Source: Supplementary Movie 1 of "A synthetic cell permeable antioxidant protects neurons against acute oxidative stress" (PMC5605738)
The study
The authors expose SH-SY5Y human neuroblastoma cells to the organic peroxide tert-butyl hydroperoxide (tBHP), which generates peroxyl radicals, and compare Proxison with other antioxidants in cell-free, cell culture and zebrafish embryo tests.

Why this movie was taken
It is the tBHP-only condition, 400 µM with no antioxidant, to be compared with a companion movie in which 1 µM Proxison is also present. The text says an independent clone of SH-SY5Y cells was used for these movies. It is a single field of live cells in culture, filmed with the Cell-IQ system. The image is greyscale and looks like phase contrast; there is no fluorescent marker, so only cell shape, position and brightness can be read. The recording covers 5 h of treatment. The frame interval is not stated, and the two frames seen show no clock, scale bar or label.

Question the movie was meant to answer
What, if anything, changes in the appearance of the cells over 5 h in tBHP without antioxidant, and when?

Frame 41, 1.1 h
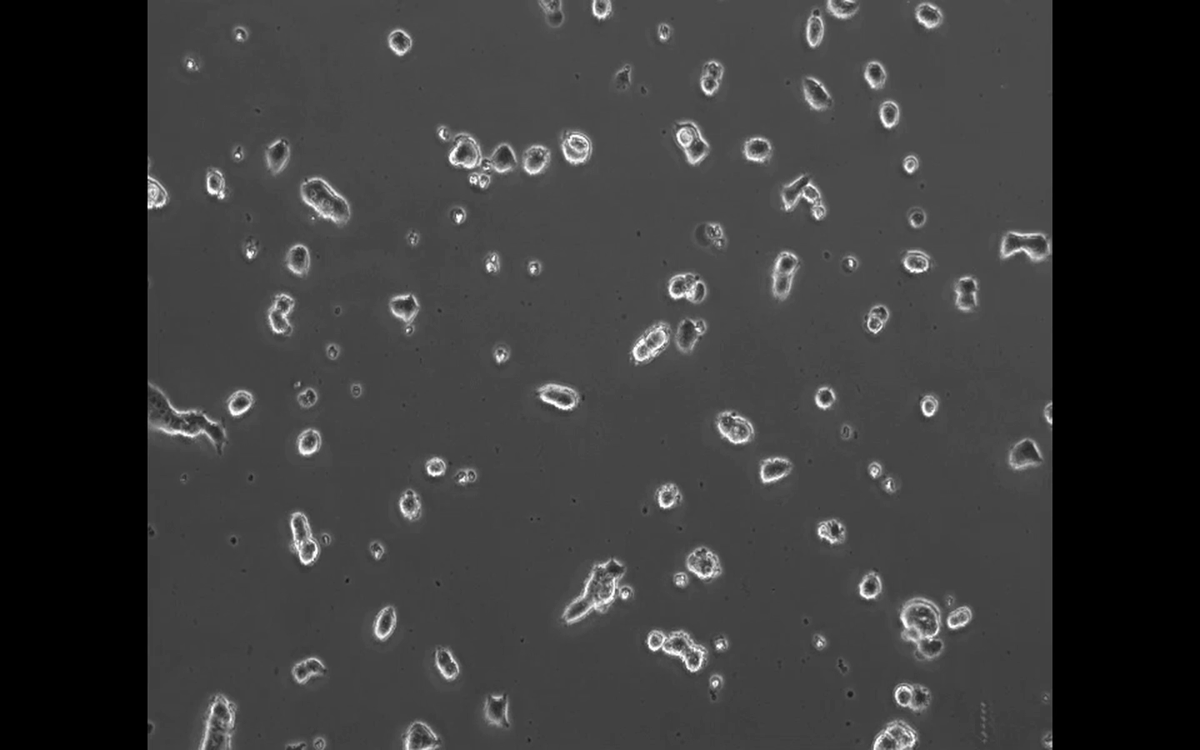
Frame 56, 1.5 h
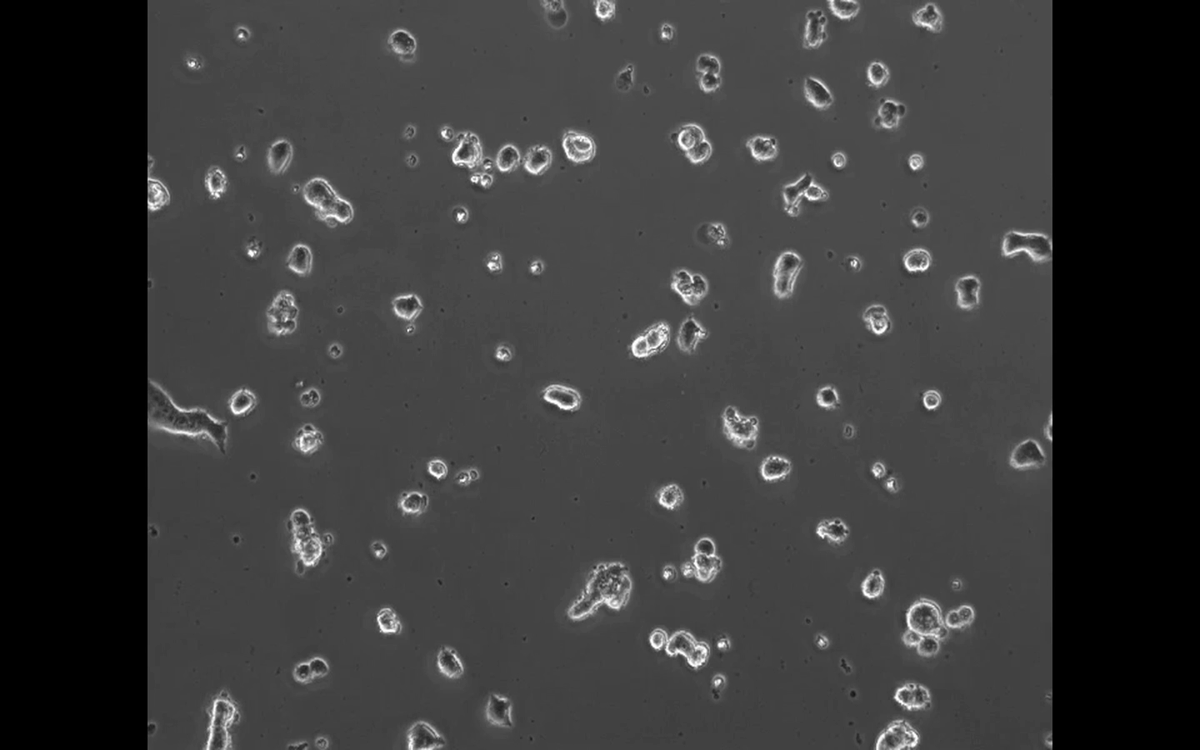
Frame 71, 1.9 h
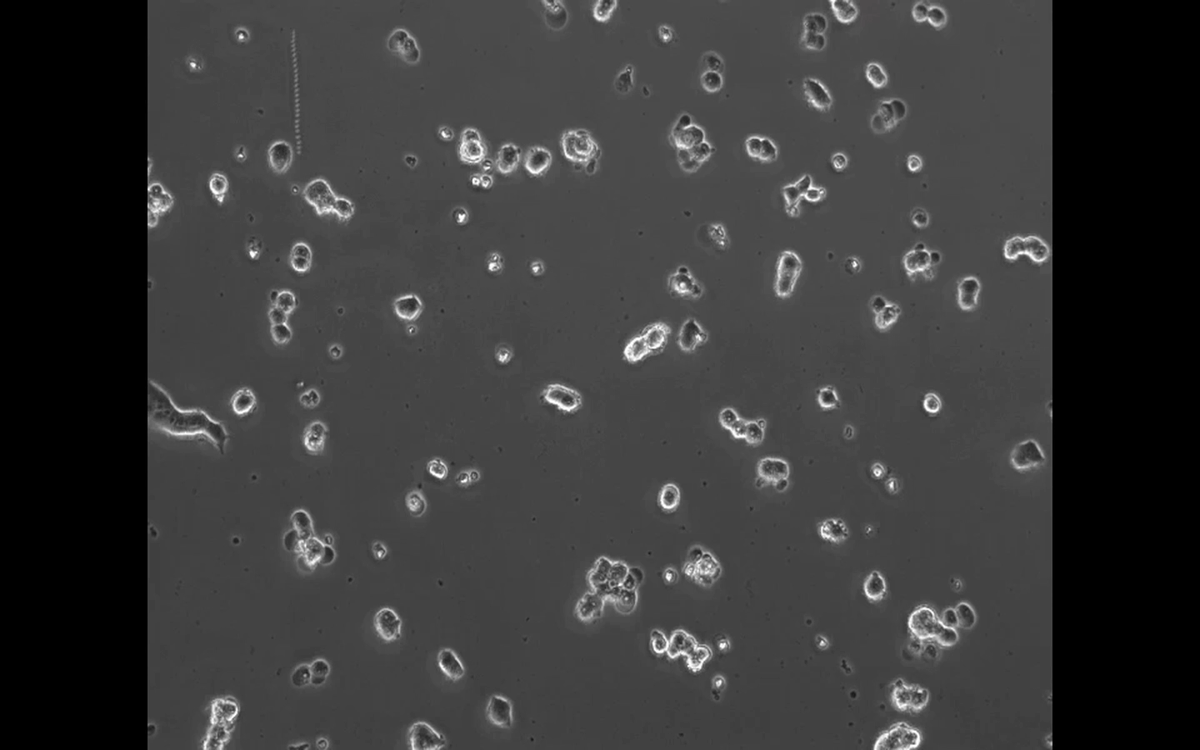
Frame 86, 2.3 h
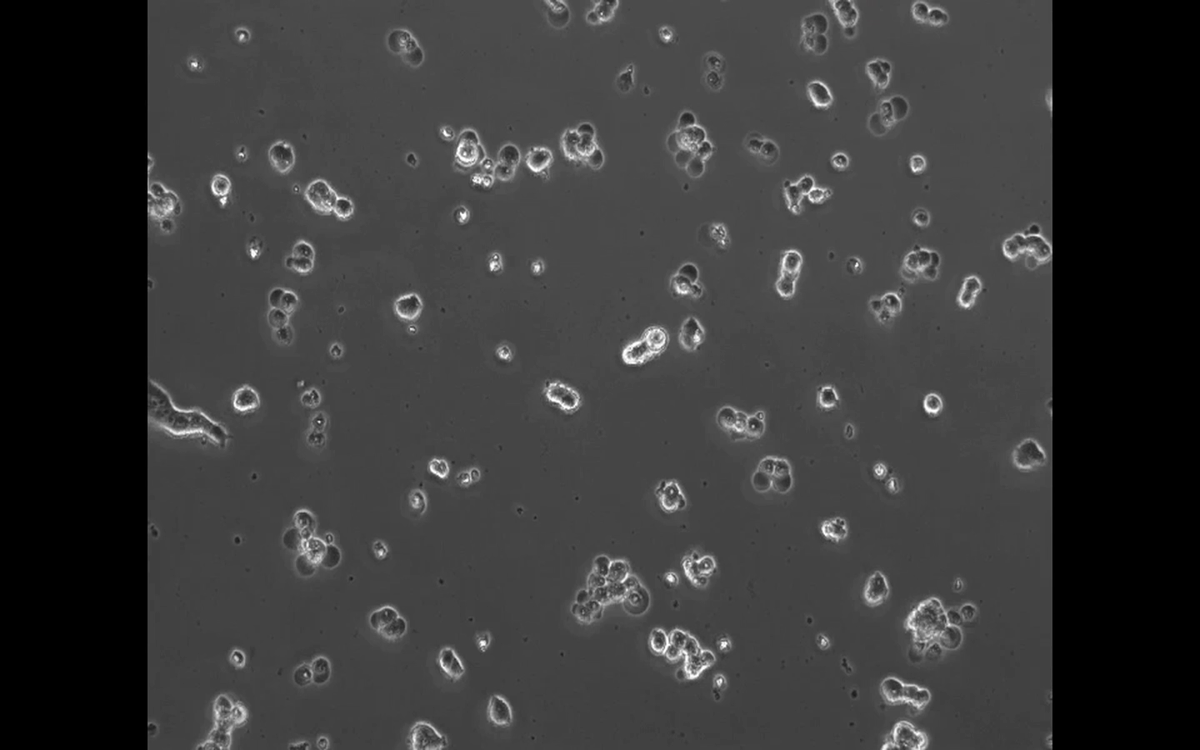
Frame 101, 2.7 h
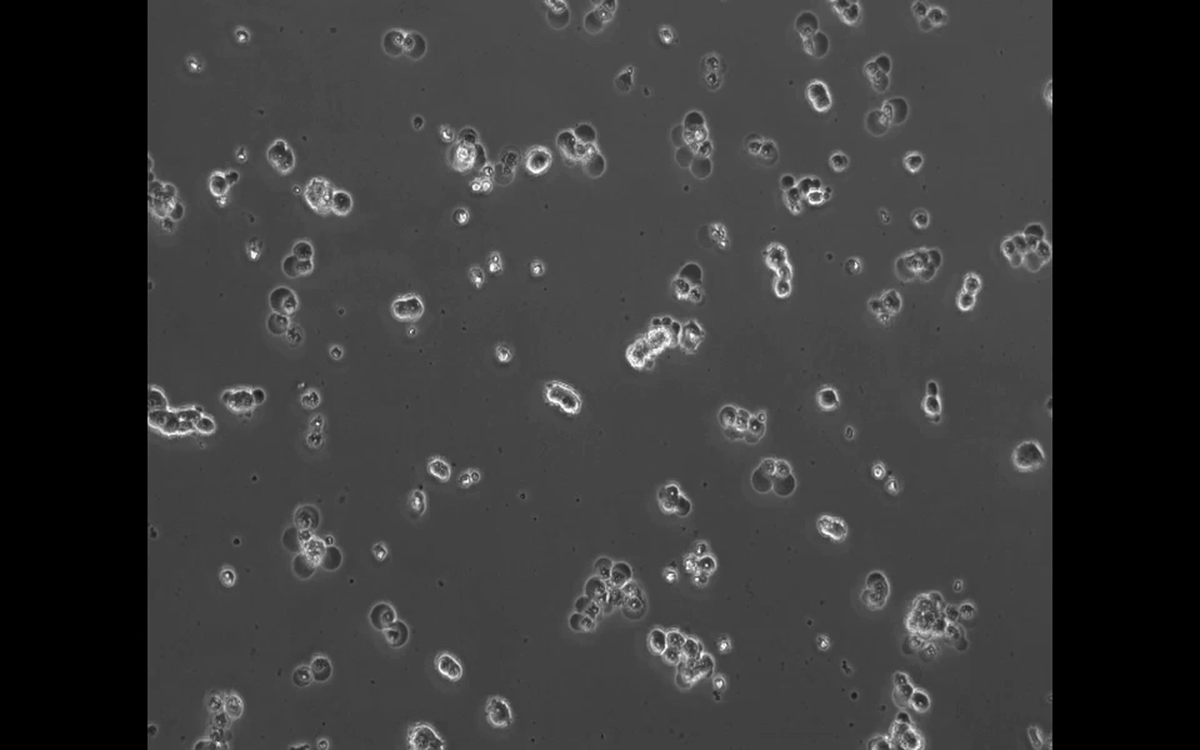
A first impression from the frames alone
Among the first cells to bleb, this one forms broad balloons very late, so blebbing and ballooning are separable. Seen: it becomes lobed at 0.7 h, stays knobbly to about 2.6 h, is smooth and oval by 2.7 h, and is strongly refractile with one small dark lobe from 3.1 to 3.9 h. It elongates into several lobes at 4.0 h and has two broad lobes at 4.3 h. A nearby oval stays fairly smooth until 1.8 h yet has two large balloons by 2.3 h. One cell therefore took over 3 h from first lobes to broad balloons and another took about one image step. Inference: early blebbing may reflect a contractile cortex in a cell that still has ATP, while ballooning reports a later loss of volume control. Blebbing might even mark cells that keep their energy supply longer.

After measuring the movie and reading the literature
A knobbly cell ballooned late under peroxide
One peroxide-treated cell was bumpy for about two hours before large clear balloons appeared late, but across 33 cells early bumpiness did not predict when a cell ballooned, and part of this cell's first "lobe" may be a small drifting body touching it.

Cells exposed to an organic peroxide lose their bright outline and swell into clear balloons. The first reader saw one cell that was lobed early but ballooned late and suggested that the two are separable, with blebbing perhaps marking cells that keep their energy longer.

The decisive tests for that last idea went against it or cannot be run. When I scored early bumpiness in shuffled, unlabelled images, it did not predict balloon time in 33 cells (rho -0.06, p=0.76). My blinding was partial because I had already seen the cells. The seven cells lobed by image 4 ballooned earlier than the rest, median image 6 against 8, p=0.019, though ordering alone pushes that way. One automated count leaned towards the reader, rho 0.37, p=0.06, but weakened once doubtful tracks were removed. There is no energy reporter, contractility inhibitor or untreated movie.

The described sequence is largely seen. The file holds 13 distinct images about 25 minutes apart. The target is knobbly through image 7, smoother in image 8, has one dark lobe in images 9-10 and broad balloons by image 12; the neighbouring oval goes from nearly smooth in image 5 to ballooned in image 7. But knobs are already there in image 1, and the conspicuous first lobe arrives in one step as a one-sided ring-like addition with a 28% larger footprint. Similar loose bodies come and go beside neighbours, so contact is a live alternative for that lobe.

The target is unusual: 2 of 33 cells waited six images between lobe and balloon, and 28 of 33 waited two or fewer. The onset correlation of 0.76 looks like the reader's own refutation, but the rule that balloons follow lobes gives 0.74 by itself, so it decides nothing.

Separability in a modest sense holds. With Proxison, 12 of 12 picked cells, many with rim knobs, had no balloon at the end, and no full-size ballooned cell was seen in the final field, apart from one small body with a dark lobe. The source paper already says protected cells bleb slightly yet stay healthy. Whether those knobs are peroxide injury or ordinary behaviour is untested.

The principle is known. Swelling and blebbing are described as distinct, oxidative necrosis as cytoskeletal disruption followed by pressure-driven swelling, and ferroptotic death as asynchronous stages with a swelling bleb. What remains is a set of per-cell timings in one field and a real but unexplained outlier. Low interest.

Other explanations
(1) Early blebbing marks cells that keep energy or volume control longer (first reader). For: 2 of 33 cells had 6-image lags; automated early-knob count against halo loss rho 0.37, p=0.06, n=26. Against: 0.27, p=0.23 after dropping edge, merged and spiky cells (n=21), and that counter also counts spikes; blind score null; the 7 cells lobed by image 4 ballooned earlier, not later, than the other 26 (median image 6 against 8, p=0.019), although the order lobe-before-balloon itself pushes that way. About 4%.
(2) Lobes and balloons are one continuous process with a short lag, and the target is an exception. For: 28 of 33 within 2 images; onset correlation rho 0.76, 0.85 without the target. Against: a permutation keeping balloon after lobe gives mean rho 0.74 (95% 0.59-0.85, p=0.37), so the correlation neither proves coupling nor refutes separability. About 20%; compatible with the best explanation for late lobes.
(3) First lobe is a drifting ring body or second cell landing on the target. For: ring bodies appear and vanish beside neighbours between images 2 and 4; abrupt one-sided +28% footprint. Against: never resolved as separate later; knobs on the rest of the rim are real. About 45% as a contributor (not exclusive of the others).
(4) A different cell replaced it. Position and overlap persist in all 13 images. About 3%.
(5) Focus or compression. Neighbours are sharp in the same images. About 2%.

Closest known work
Nearest: PMC8167089 (opened, passages). Erastin/RSL3 ferroptosis: cells round, form a single swelling bleb, then lose membrane integrity, with per-cell lag times between rounding, calcium rise and PI uptake. Same: staged peroxidative death, asynchronous between cells, swelling bleb. Differs: other inducers and cells, has reporters, no early-knob against balloon comparison in the passages read.
PMC3513597 (opened, passages): review; oxidative or ATP-depletion necrosis needs cytoskeletal disruption, then pressure-driven expansion, giving blebs then rupture. Same two-step frame; ties bleb formation to ATP loss.
PMC3758302 (opened, passages): swelling and blebbing are distinct though usually conflated; undifferentiated cell lines form fluid-filled balloon blebs. Same concept, other injury (excitotoxic neurons).
PMC5605738: source paper.
Left as new: only per-cell timings in tBHP-treated SH-SY5Y (2 of 33 long lags, no predictive value of early knobs); no new principle.

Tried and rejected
Onset correlation (rho 0.76): rejected as evidence in either direction because the ordering alone gives 0.74. Automated knob count: counts spikes and merged tracks; its weak trend in favour of the reader (rho 0.37, p=0.06) is reported but not relied on. Three unblinded knobbly cells (38, 53, 55; balloons at images 4, 8, 9) against 30 others, median 7, p=0.87; this replaces the first calculation in a check (p=0.79), which had left out one cell. Blind score without already-ballooning cell 26: rho 0.04, p=0.84. Halo loss agrees with eye-scored balloon time (rho 0.90, n=26) and was kept, although 26 of the 33 cells only had usable values. Area tracks of cells 4, 9, 13, 28, 38, 46 and 50 show merging with neighbours and were not used for growth claims. Eight literature searches found no per-cell comparison of early bleb and balloon onset in peroxide; index limited to titles and abstracts.

